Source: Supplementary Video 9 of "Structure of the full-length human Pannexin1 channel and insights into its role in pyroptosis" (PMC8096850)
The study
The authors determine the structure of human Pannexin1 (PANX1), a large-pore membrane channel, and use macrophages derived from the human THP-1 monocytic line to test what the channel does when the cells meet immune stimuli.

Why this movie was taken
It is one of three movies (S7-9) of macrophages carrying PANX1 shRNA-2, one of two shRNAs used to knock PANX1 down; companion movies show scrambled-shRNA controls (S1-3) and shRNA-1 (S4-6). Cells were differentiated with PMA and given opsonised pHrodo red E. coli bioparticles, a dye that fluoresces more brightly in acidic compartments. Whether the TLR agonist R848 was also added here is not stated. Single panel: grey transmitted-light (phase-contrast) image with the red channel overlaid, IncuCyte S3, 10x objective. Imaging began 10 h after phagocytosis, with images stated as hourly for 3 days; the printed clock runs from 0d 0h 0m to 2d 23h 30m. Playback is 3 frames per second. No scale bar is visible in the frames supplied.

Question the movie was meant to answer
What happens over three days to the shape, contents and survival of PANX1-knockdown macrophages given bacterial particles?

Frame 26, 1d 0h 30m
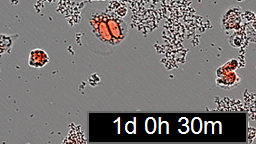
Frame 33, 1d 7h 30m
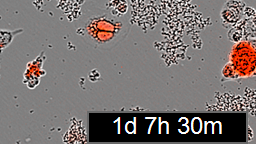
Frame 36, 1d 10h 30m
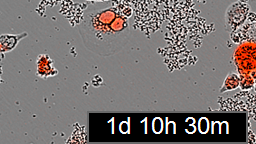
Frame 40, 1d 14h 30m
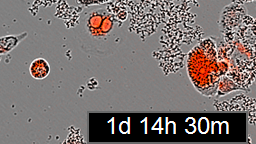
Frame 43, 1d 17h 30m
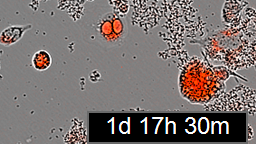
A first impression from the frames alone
The vacuole pair appears to turn in one direction for nearly a full turn, in two bursts separated by a long pause. Seen in frames: the line joining the vacuoles keeps turning counter-clockwise. One vacuole goes from upper right (1d 0h-5h), to top (1d 7h30), upper left (1d 9h-12h), left (1d 14h-16h) and slightly below left (1d 18h-2d 10h). It then reaches the bottom (2d 16h30), lower right (2d 18h30) and right (2d 20h-23h). By eye this is roughly 300 degrees, with no large reversal in the supplied frames. The bursts fall in the two periods when the vacuoles are large; the pause falls when they are smaller. The notes mention rotating and swinging but not a consistent direction. Known: actomyosin and microtubule-dynein systems can rotate nuclei, and some adherent cells show handed actin swirling. Inference: a cortical or perinuclear flow may turn the pair as one body, perhaps gripping it better when it fills the cell. One cell cannot separate handedness from chance.

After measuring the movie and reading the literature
Macrophage's giant vacuoles turn slowly, almost full circle
In one macrophage filmed for three days, two giant acid vacuoles and the small vesicles around them turned together by roughly 260 to 320 degrees, mostly counter-clockwise, in two long bursts separated by a pause of about 15 hours; whether the direction means anything is untested.

A macrophage depleted of PANX1 and loaded with bacterial particles fuses its acidic vesicles into two giant vacuoles by about one day. The first reader thought the pair then turned almost full circle. In this one cell that is right. Hourly tracking gives +320° counter-clockwise between frames 26 and 73, with 39 of 47 steps in that direction. There is a burst of 152° over 15 h, a pause of about 15 h, and a burst of 133° over 10 h. Two reversals, about 35° and 12°, were missed in the still frames.

The turn is not a bookkeeping error. Registration of the whole vesicle cluster, which ignores vacuole identity, follows the same curve. It recovers synthetic turns of both signs and reverses when images are mirrored. Anchored on the pair it gives less, 258-294°, so the net is about 260-320°. Neighbouring small vesicles travel with the pair, while the field does not rotate. A probable handling event clears debris between frames 61 and 62, but the second burst begins earlier.

What turns is the packed centre of the cell. By eye, the faint lamella shifts from lower left to below, right, below and right again, so it does not make the same turn. That favours contents turning inside the cell, but slow repolarisation may contribute. The cause is untested: there is no cytoskeletal label and no inhibitor. The idea that larger vacuoles are gripped better has only a weak trend behind it (rho 0.26, p=0.10).

Is it handed? Not shown. The sign excess is strong if hours are independent (p=2e-5) but not if turning persists for 12 h (p=0.12). Of five other movies, two hold a cell turning far, both counter-clockwise (S4, S8); three do not. Scorable automatic tracks split 5 counter-clockwise to 3 clockwise, although no clockwise track exceeded 45°. Three agreeing cells have a one in four chance. The S4 estimate differs between forward and backward registration, and the S8 cell turns with its lamella, so mechanisms may differ. Scrambled controls were not opened, so nothing links the turning to PANX1.

Supplementary Fig. S10, the figure for this experiment, plots particle signal, survival and cell size, not movement of contents; the text passages, legends and Fig. 5 are also silent. The nearest paper opened shows Caco-2 nucleus and cytoplasm rotating together clockwise at about 50°/h under actomyosin. Turning of cell contents is therefore a known behaviour. What is left as new is a single, slow, paused example in a vacuole-filled macrophage.

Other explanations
1. Repolarisation or turning of the whole cell carries the contents. For: S8 turns with its lamella and S4's lamella side shifts; in S9 the lamella also ends displaced counter-clockwise. Against in S9: the lamella swings back while the pair does not (by eye). 0.35.
2. Direction is chance persistence. For: 12 h-block p=0.12, two reversals, 5 versus 3 tracks by sign. Against: the three large turns share a sign. About 0.8 for the direction carrying no information; compatible with either driver.
3. Identity swap or hourly 180° aliasing. Against: whole-cluster registration, side vesicle, steps of 29° or less. 0.03.
4. Stage or image rotation. Against: field and debris do not turn; only translational jumps seen. Below 0.01.
5. Handling torque caused burst 2. Against: it starts about two frames before the change at frames 61/62. 0.05.
6. Fusion or growth reshuffles the contents. Applies to the 25-26 fusion step (-17°, outside the scored window), not the later smooth turn. 0.05.

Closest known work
Nearest, opened by passages: PMC12387757. Isolated Caco-2 cells rotate nucleus and cytoplasm together, always clockwise viewed from above, about 50°/h, driven by actomyosin; it also cites counter-clockwise nuclear rotation proposed in human fibroblasts. Same: contents turn as one in a spread cell. Differs: cell type, speed (about 10°/h here), a long pause, opposite displayed sense (viewing side unknown here). Left as new: one vacuole-filled macrophage showing slow, paused turning of its vacuole mass.
Search result openings only, not opened: PMC6432717 (chiral actin swirling), PMC10942803 and PMC6527183 (organelle-based cell chirality), PMC3972233 (nuclear motility in glioma cells), PMC1988836 and PMC3279510 (giant vacuoles in infected macrophages; no rotation in the openings shown). Seven searches found no handed rotation of macrophage vacuoles; only open-licence titles and abstracts were covered.

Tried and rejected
Rejected after checks: identity swap, aliasing, estimator bias (mirror and synthetic turns), stage rotation. Not supported: vacuole size sets speed.
Results against a shared direction: raw totals in a check for S7 (+220), S8 (+688) and S5 (+160) were not accepted, because only 54, 31 and 45 of 71 steps passed the reliability test; reliable steps alone gave +44, +268 and +26. S4 forward and backward sums disagree (216 versus 110). S7 is nearly static by eye in frames 44-73. S7 late, S5 and S6 tracks are slightly clockwise (-38, -2, -36).
Not done: scrambled controls; the large right-hand S9 cell, near the text box, was not tracked; lamella direction was judged by eye. The first segmentation attempt failed on an import.

